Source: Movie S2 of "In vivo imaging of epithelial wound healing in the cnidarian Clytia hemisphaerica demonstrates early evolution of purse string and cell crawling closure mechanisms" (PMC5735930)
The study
The authors wound the single layer of large, flat, transparent epithelial cells covering the exumbrella (upper surface of the bell) of live 2–3 week old medusae, by handling or by gentle abrasion with a drawn glass pipette, and film the wounds. Beneath the cells lie a basement membrane and the jelly (mesoglea). Some animals receive blebbistatin, an inhibitor of non-muscle myosin II.

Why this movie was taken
It is the solvent control for the blebbistatin experiment. The animal is in sea water with DMSO diluted 1:10,000 and no inhibitor; for imaging, animals are relaxed in tricaine under a cover slip. Single panel, DIC (grey relief, no fluorescent marker); cell outlines and nuclei can be seen in DIC. Frames were taken every 12–13 s; the caption gives a duration of 15 min. No clock is printed. Scale bar 50 µm.

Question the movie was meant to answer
How do the wound and the cells around it behave over time when only the solvent is present?

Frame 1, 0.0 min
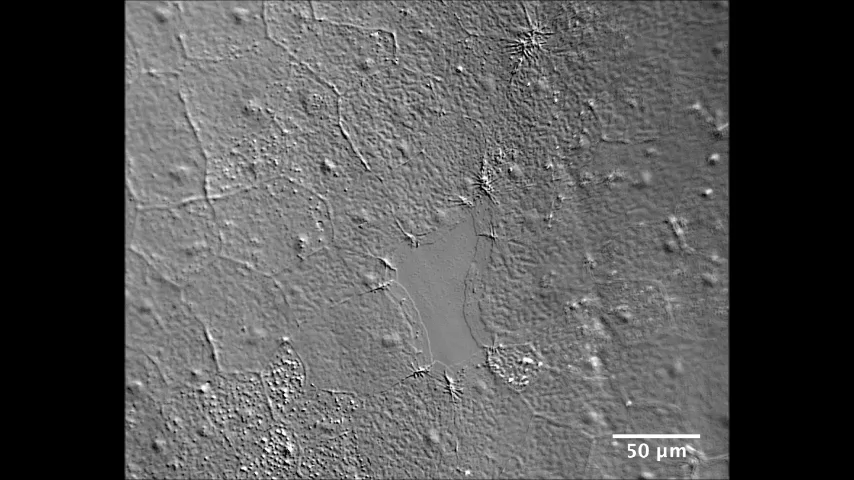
The exumbrella of this young medusa is covered by one layer of very thin, broad epithelial cells, joined at their borders and attached to a basement membrane over the jelly. The sheet normally seals the animal from sea water, so a breach must be closed quickly. In other epithelia, marginal cells do this by crawling on lamellipodia built by actin polymerisation, by tightening an actomyosin cable along the edge (a purse string), or by both. Blebbistatin tests how much myosin II contributes; this animal, given only DMSO, shows the baseline response.

The sheet now has an open gap, roughly 45 by 85 µm, whose smooth floor is probably exposed basement membrane. Marginal cells seem already to have responded: along the two long sides, a thin outer contour runs ahead of a second line, as expected of flat lamellipodia spreading over the substrate. Spiky, puckered clusters sit around the margin, probably where neighbouring cells meet and membrane is gathered or under tension, although abrasion could also have crumpled it. Polygonal borders remain intact farther away. Several cells are packed with granules, including one touching the wound; they may be damaged or simply vesicle-rich. A single frame cannot show whether the edge is advancing.

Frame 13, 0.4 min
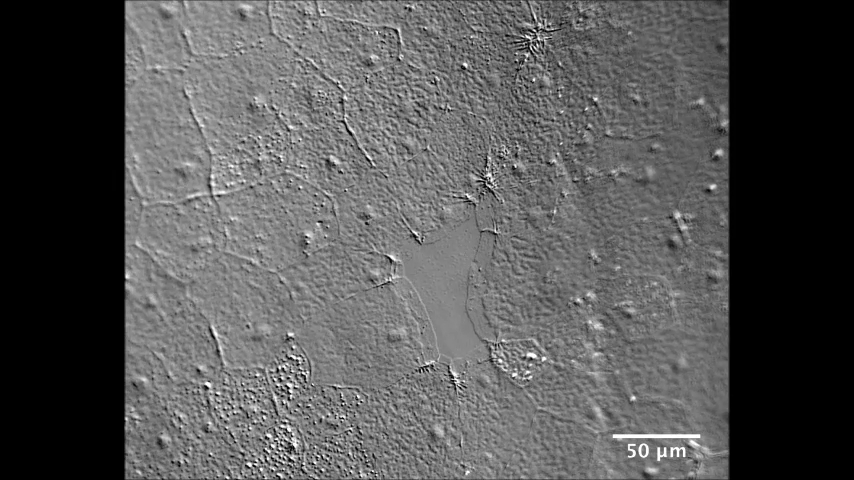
The marginal cells are already advancing their lamellipodia over the exposed substrate: mid-wound narrows by about 2–3 µm in these 27 s, roughly 5 µm per minute for the two fronts together. The whole epithelium also slides a few micrometres, which is movement of the animal rather than migration, and the narrowing remains once that is discounted. The thin outer contours stay continuous ahead of the second line while they move, which supports lamellipodia over torn membrane flaps.

On the short stretch of margin between two neighbouring puckers the joining line becomes straighter and more distinct, with a faint thin rim ahead of it. The cell there may be tightening its edge while spreading, but DIC cannot show whether actomyosin generates that tension. The puckers persist, and borders farther back keep their arrangement, so the clearest response is at the margin.

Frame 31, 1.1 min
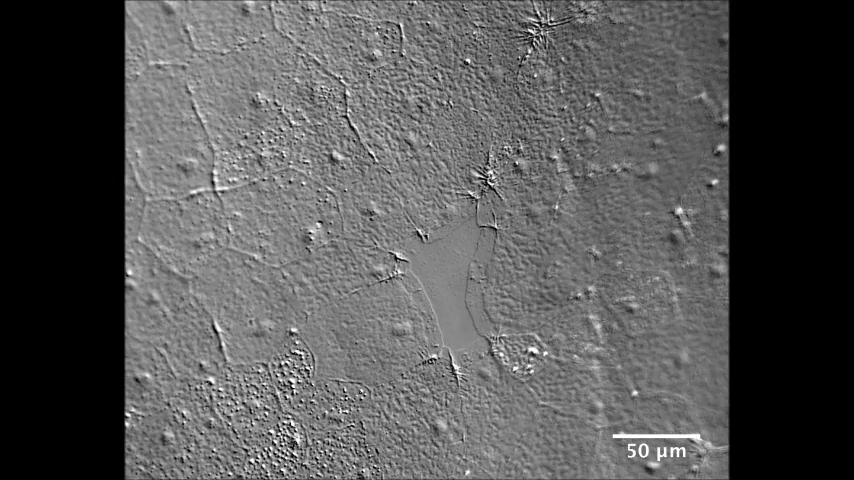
The marginal cells keep closing the gap steadily, and probably in two ways. After allowing for continued sliding of the whole epithelium, the long margins draw about 4 µm closer over 40 s. Their thin leading contours remain continuous, consistent with lamellipodia advancing over the exposed substrate.

At the narrow end beside the granule-filled cell, the free edge between two neighbouring puckers shortens by about 1 µm, and one pucker extends a sharper point into the gap. The two puckers on the opposite long margin approach by about the same amount. This behaviour weakens the idea that the puckers are only crumpling from abrasion: they are more likely cell–cell junctions where membrane gathers as each cell shortens its exposed edge. An actomyosin cable could pull them in, but lamellipodia meeting and zippering along the substrate would look similar in DIC. Cells farther back keep their neighbours, so closure does not involve visible rearrangement of the sheet.

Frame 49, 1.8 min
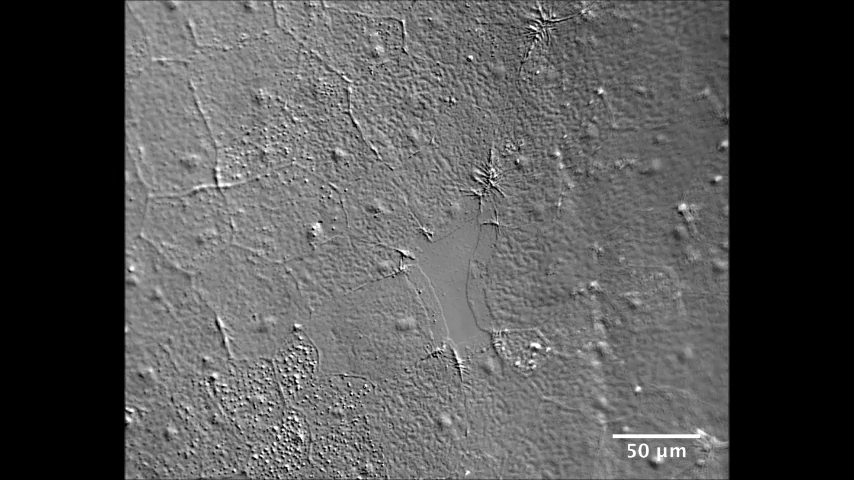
The marginal cells keep moving into the gap at a steady pace while their corners draw together around much of the wound. Once the sliding of the whole animal is discounted, the exposed substrate narrows by another 3–5 µm along its length in about 40 s. The broad cell facing the granule-filled one contributes more, roughly 2–3 µm, and the opposite margin 1–2 µm. In the broad cell the second line advances almost as far as the leading contour, so its thin zone hardly widens: the cell body follows its front rather than being left behind. It may be pulled by its own lamellipodium or stretched by tension along the edge.

Edge shortening is modest but not confined to one place. The pairs at the narrow end and on the opposite margin each close by up to 1 µm, and the large pucker at the other end fans out into more and longer folds while the small corner pucker beside it edges closer. DIC cannot identify the motor. The granule-filled cell keeps its position, and cells behind the margin keep their neighbours.

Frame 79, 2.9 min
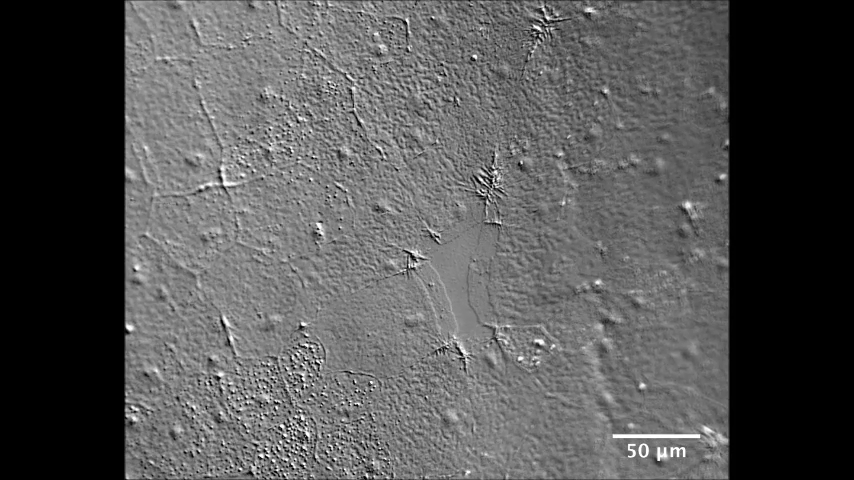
The wound margin is being drawn inward at its cell–cell corners as well as spreading. After correcting for the animal's slide, mid-wound closes by 5–6 µm in 65 s, the same pace as before. The thin zone on the granule-filled cell's side widens by 1–2 µm, because its leading contour advances while the line behind it barely moves. This supports lamellipodial protrusion there, whereas the broad cell opposite moves its body and front forward together.

The paired puckers on that opposite margin compact and shift about 3 µm into the gap, and the border running back from them looks straighter and more distinct, suggesting tension reaching into the sheet. The two puckers at the narrow end crowd together, and the granule-filled cell's wound-side corner sharpens and edges inward by about 2 µm. At the far end, the large pucker and the small corner pucker beside it join into one fan of folds. A contractile edge cable could gather these corners, but lamellipodia dragging on their attached borders could too. Cells behind keep their neighbours, so they are probably stretched or drawn forward rather than rearranged.

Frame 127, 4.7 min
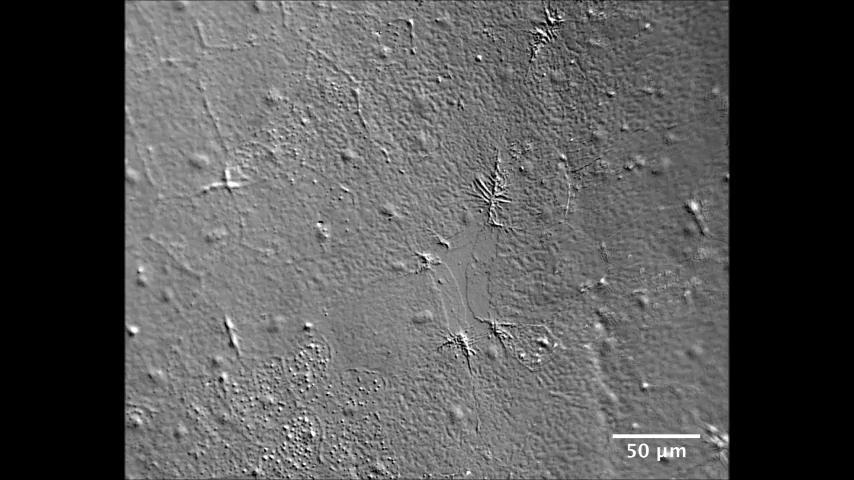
The marginal cells keep closing the gap at about the same pace, and the margins move unequally. Bare substrate at mid-wound shrinks from about 15 to 6 µm in 108 s. After allowing for the animal's slide, the broad cell facing the granule-filled one advances about 6 µm and the opposite front about 3 µm. The lines behind both fronts move forward too, so cell bodies are being drawn in with their lamellipodia. Texture in the cells behind the margin shifts toward the wound as well, less with distance, so the sheet is probably being stretched.

The paired puckers move roughly another 3 µm inward, and the granule-filled cell's corner about 5 µm. At the wound end away from that cell, the short folds beneath the large pucker converge into one hooked edge. These changes fit edge shortening; whether a myosin cable or lamellipodial traction drives it remains open. Over 100 µm from the wound, a junction between intact cells now forms a compact, thick cross. A late focus shift dims its arms, but the cross may mean that tension or contraction is not limited to the margin.

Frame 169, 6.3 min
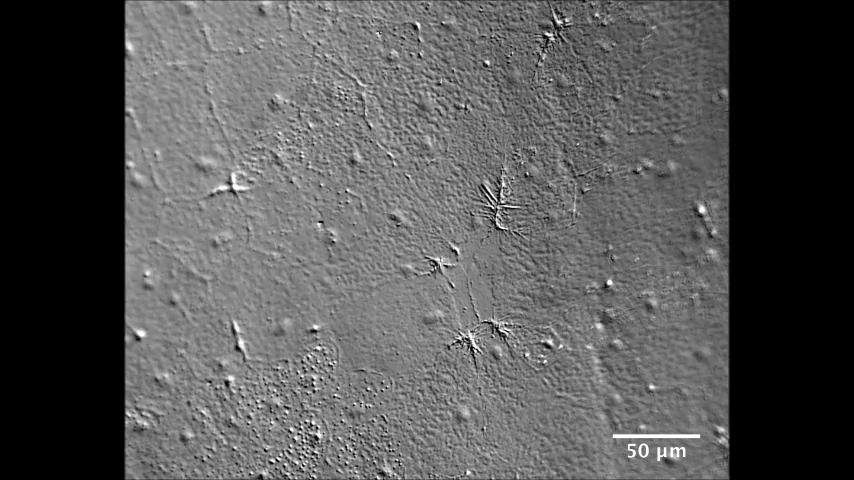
The marginal cells on opposite sides now meet over most of the exposed substrate, and they do so in sequence. Their leading contours first touch near the narrow end at about 5.2 min and at mid-wound by about 5.8 min, so contact zips from the narrow end toward the paired puckers. A second, fine beaded line starts beneath the large pucker and runs the other way. What remains open is probably a small area beside the paired puckers, a few micrometres across. Smooth thin zones about 10–14 µm wide flank the contact line, so lamellipodia met first while the thicker cell bodies lie behind. Whether junctions already seal the seam is not visible in DIC.

Relative to the animal's slide, the narrow-end cluster and the granule-filled cell's corner move about 3 µm inward and toward each other until their spikes touch; the paired puckers advance about 2–3 µm, while the large one hardly moves. The cells are thus still shortening the margin as lamellipodia meet, by contraction, adhesion zippering or both. Farther back, neighbours remain unchanged.

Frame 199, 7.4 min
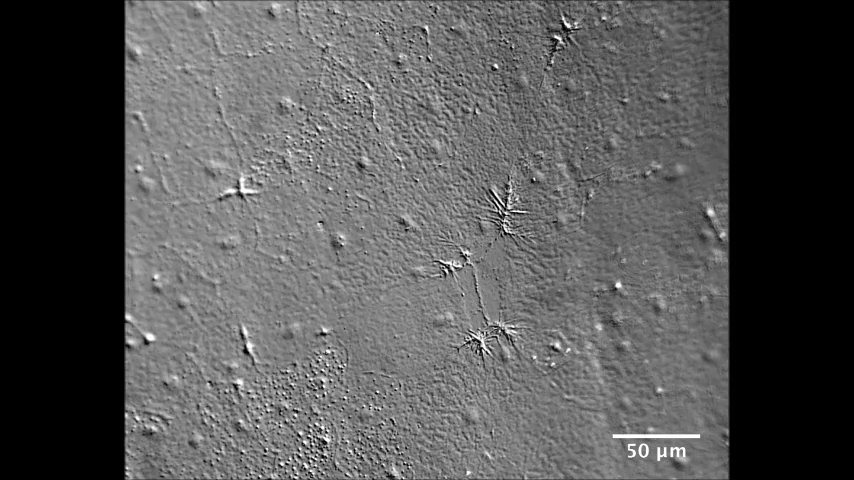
The marginal cells complete their contact and begin to consolidate it. The last open area, beside the paired puckers, closes at about 7 min as the mid-wound seam extends up to meet the finer beaded line coming from the large pucker. The seam, barely a thin line at 6.3 min, becomes thicker, beaded and continuous down to the narrow end. The beading probably reflects overlapping or ruffled membrane where adhesions begin to form, though DIC cannot show junctions or a watertight seal.

After correcting for the animal's slide, the outer of the paired puckers shifts about 2 µm toward its partner and the seam, and the narrow-end pair draws about 2 µm closer together. The large pucker stays put. The smooth zone narrows by 1–2 µm on the side away from the granule-filled cell and hardly at all on the other, so one cell body is starting to close on the seam. In other Clytia wounds, contraction begins once lamellipodia have covered the basement membrane (PMC13329811), which fits this timing but is not demonstrated here.

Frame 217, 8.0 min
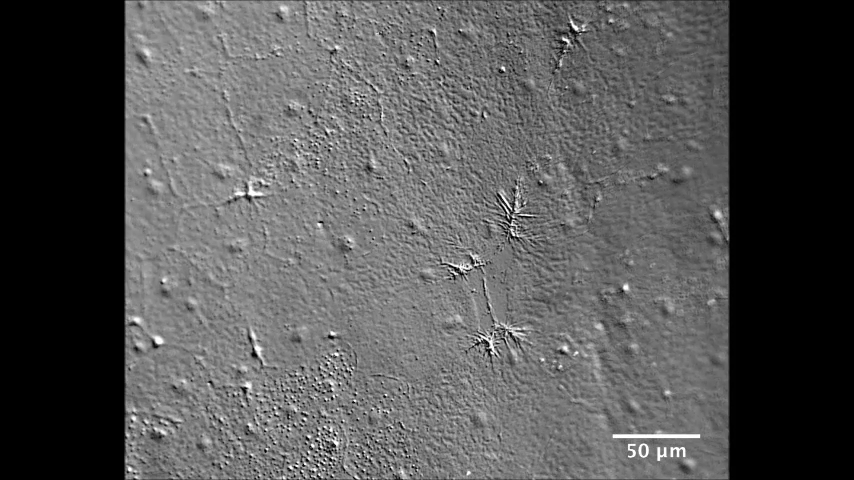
The marginal cells keep consolidating their contact, and the resolvable movement is small and at their corners. After allowing for the animal's slide, the outer of the paired puckers moves about 1 µm toward its partner, forming a more compact cluster, and the narrow-end pair draws about 1 µm closer together. The seam between these clusters keeps its length within about 0.5 µm but looks straighter and less beaded, as if ruffled or overlapping membrane is being taken up before the seam itself shortens. Gathering thus continues after the leading edges have met, so lamellipodial crawling over bare substrate is unlikely to be its only cause; residual contraction or growing adhesion could both pull the corners in.

The smooth flanking zones narrow slightly, by about 1 µm or less, so the thicker cell bodies still lag. The line toward the large pucker is fainter, leaving a complete seal there uncertain, although focus may contribute; the large pucker also comes about 1 µm nearer the paired ones. Distant cells slide together.

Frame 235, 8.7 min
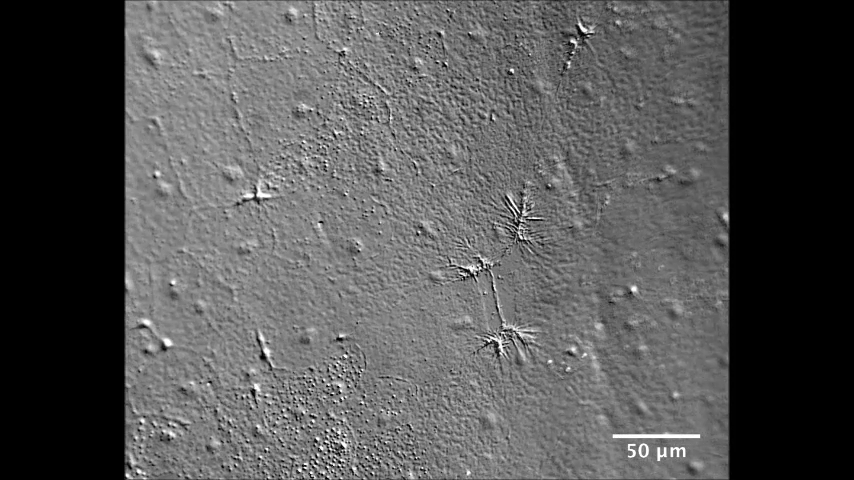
The marginal cells keep tightening an apparently closed seam, now slowly along both of its arms. After allowing for the animal's slide, the outer of the paired puckers moves about 1 µm toward the seam, the distance from the pair to the large pucker falls by about 1 µm, and the narrow-end pair edges perhaps 0.5 µm toward them. The line from the paired puckers to the large pucker becomes distinct and beaded again and stays so, which makes contact there more likely, though DIC still cannot show a seal.

The mid-wound seam thickens and stays nearly straight, probably because overlapping membrane is gathered there as adhesions mature. The smooth zones narrow by only about 0.5 µm on either side, near the resolution limit, so the thicker bodies may be following their lamellipodia slowly. A straight border running back from the paired puckers looks clearer, consistent with tension in the sheet, although focus could contribute. Distant cells keep their neighbours, so the measurable activity is mostly local.

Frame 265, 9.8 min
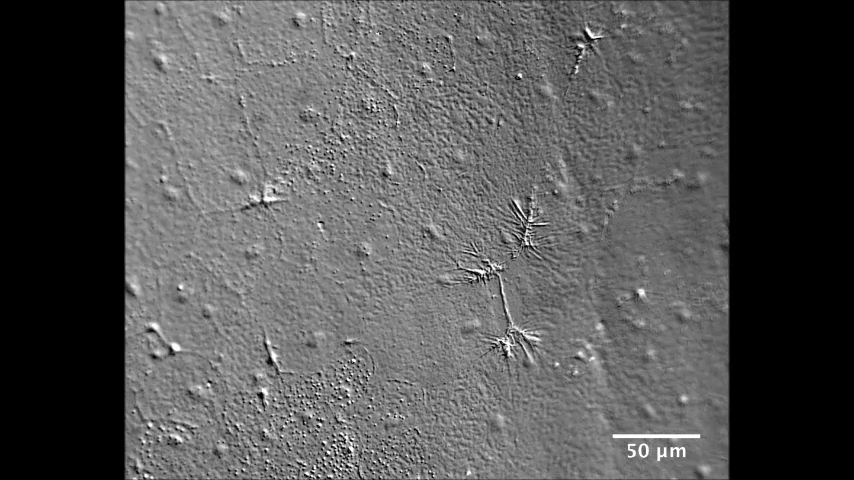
The marginal cells keep gathering along the seam, but slowly, which suggests they are in a late consolidation phase. After allowing for the animal's slide, the narrow-end puckers move about 1–2 µm toward the paired puckers, and the mid-wound seam between them shortens by about as much while staying straight and continuous. The paired puckers also edge closer to the large pucker, again by only 1–2 µm; the beaded line joining these two is shorter but partly fainter, so I still cannot confirm a complete seal on that arm.

Little bare substrate seems to remain, so this shortening probably reflects residual actomyosin tension or adhesions taking up overlapping membrane, rather than crawling into open space. The persistent spiky folds fit membrane gathered at the corners faster than the cells can smooth it out. The flanking smooth zones do not narrow clearly, so the hint at 8.7 min that the thicker cell bodies were catching up is not strengthened. Distant cells, including those with their own small puckers, slide with the animal and keep their borders.

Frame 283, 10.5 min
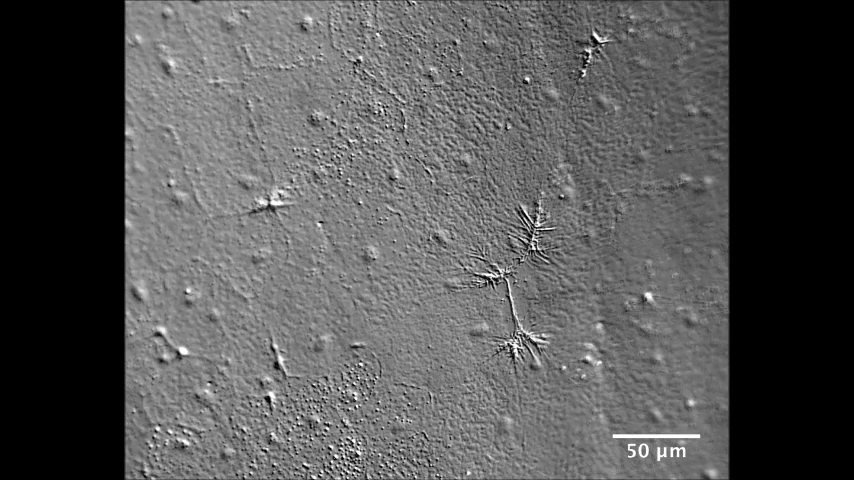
The marginal cells keep taking up the seam at a slow, nearly unchanged pace, so they still seem to be consolidating contact rather than covering new substrate. After allowing for the animal's slide, the narrow-end puckers move about 1 µm toward the paired puckers, shortening the straight mid-wound seam by that much, and the paired puckers come slightly under 1 µm nearer the large one. The gathering therefore acts along both arms, which suits tension distributed along the seam better than a pull at one end. Residual actomyosin tension, or adhesions pulling in overlapping membrane, would explain it; DIC cannot separate them.

The beaded line between the paired and large puckers is easier to follow, which favours contact on that arm without proving a seal. The radiating folds persist, so the gathered membrane has not yet been smoothed out. Cells away from the wound keep their neighbours and their own small puckers. One curved contour there becomes clearer, but focus could account for that, so it is not evidence of spreading tension.

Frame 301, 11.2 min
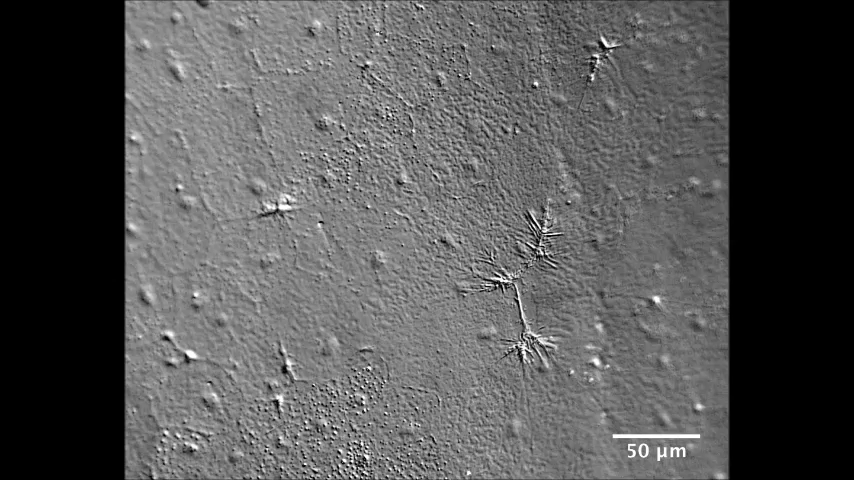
The marginal cells continue the consolidation, slightly faster. After allowing for the animal's slide, the seam between the narrow-end and paired puckers shortens by about 1.3 µm in 40 s, roughly 2 µm per minute, and the paired and large puckers come about 0.7 µm closer. Because gathering persists over successive intervals and along both arms, a sustained pull along the seam is more likely than a brief relaxation after contact. In other Clytia wounds the contraction after lamellipodia meet depends on myosin II (PMC13329811), so actomyosin is the likelier source, though this movie does not report it.

The smooth zone on the side away from the granule-filled cell is now hard to tell from the textured cell body beside the seam, so that body has probably nearly caught up with the former lamellipodium, although focus may contribute. The beaded line toward the large pucker remains traceable, supporting contact without proving a seal. The radiating folds stay prominent, so the cells have not absorbed the gathered membrane. Distant cells keep their neighbours.

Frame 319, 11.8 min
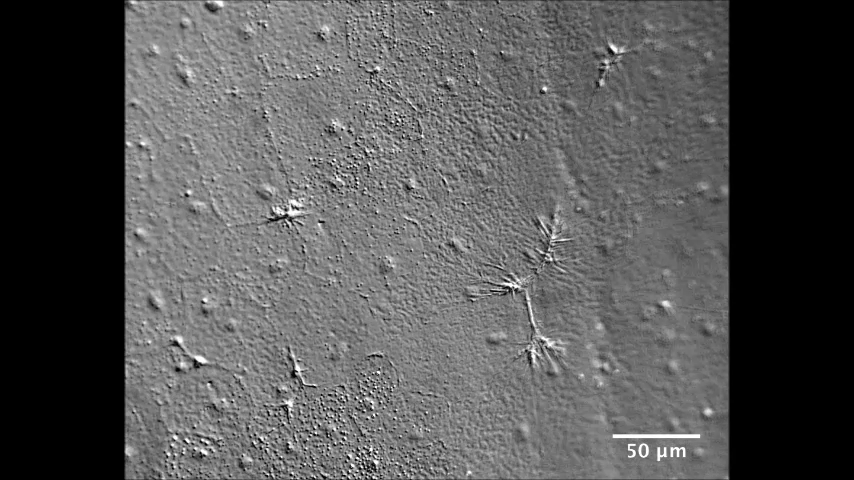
The marginal cells keep shortening their seam at nearly the same pace. The whole epithelium slides about 6 µm; once that is discounted, the narrow-end puckers still move toward the paired ones, taking the seam down by about 1 µm in 40 s, and the paired and large puckers come about 0.7 µm closer. The seam remains continuous, with no sign of reopening. The pull therefore does not pause after 11.2 min: adhesion and the resistance of the folded membrane slow the cells' gathering without stopping it.

The folds around the paired and large puckers look somewhat softer and fewer, and the line between these puckers less beaded, which could mean that gathered membrane is starting to smooth out. However, a distant pucker on the same side of the field also loses its fine tail while one on the other side sharpens, so changing focus is at least as likely. Distant cells keep their borders and neighbours.

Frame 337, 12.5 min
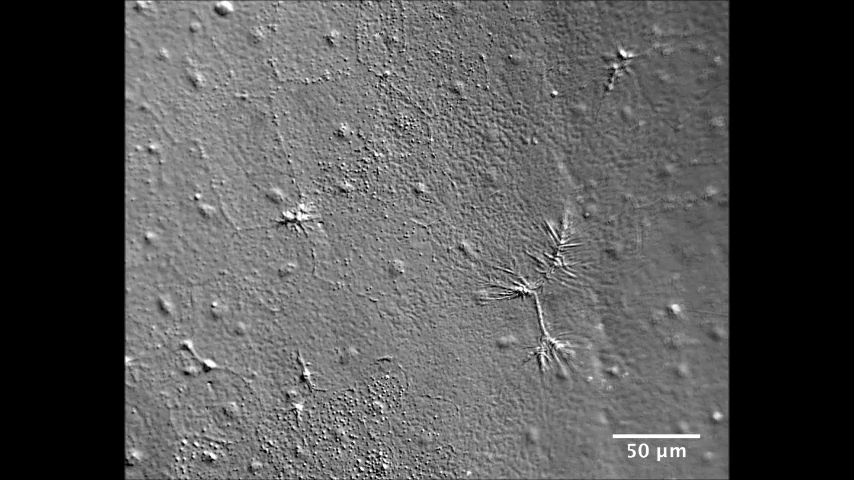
The marginal cells continue to gather along the seam without a break. The whole epithelium slides another 5–6 µm, and once that is discounted the straight seam between narrow-end and paired puckers loses a further 0.9 µm or so, while the paired and large puckers also come nearly 1 µm closer. Both arms are therefore still shortening at a little over 1 µm per minute, as a sustained contraction would do, although adhesion taking up membrane would fit too. No bare gap reopens.

The folds radiating from the paired and large puckers look crisp again, so the softening at 11.8 min was probably focus rather than membrane smoothing out. The cells therefore still carry the excess membrane gathered during closure. Away from the wound, cells keep their borders and neighbours. The distant junction that formed a compact cross earlier now has several short spikes; it lies in a part of the field that is in good focus, so this is probably a real local gathering.

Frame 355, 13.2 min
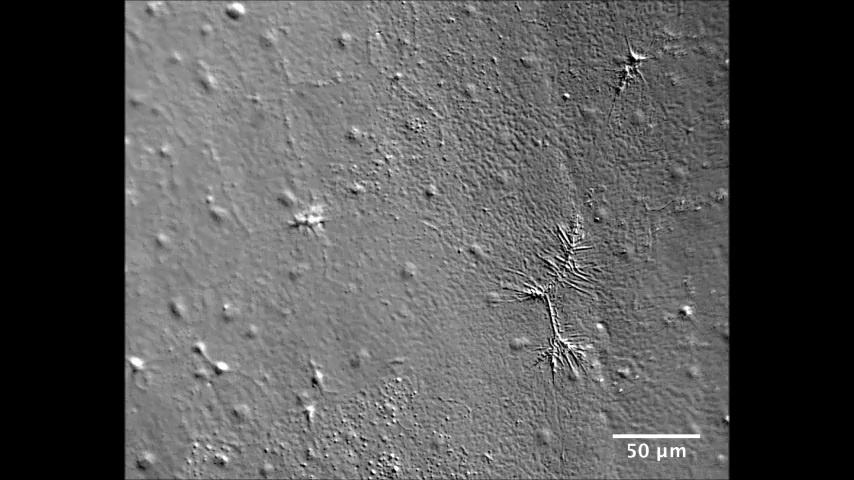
The marginal cells keep taking up the seam: once the 6–7 µm slide of the epithelium is discounted, it shortens by about 1 µm over these 40 s, to roughly 25 µm, and the paired and large puckers come about 0.6 µm closer. The pull has thus continued at nearly the same rate for several minutes after contact, against the stiffness of membrane that is already folded.

The radiating folds look finer and more numerous, fine creases appear at right angles to the narrow-end part of the straight seam, and a thin straight line runs back from the narrow-end puckers. Such creases would form if cells on either side of a shortening seam buckle along it. They show up with an abrupt focus change that also blurs granules and borders in distant cells, so their timing cannot be trusted, although faint traces of one crease are present at 12.5 min. The focus change likewise cannot be read as loss of granules. Distant cells keep their arrangement.

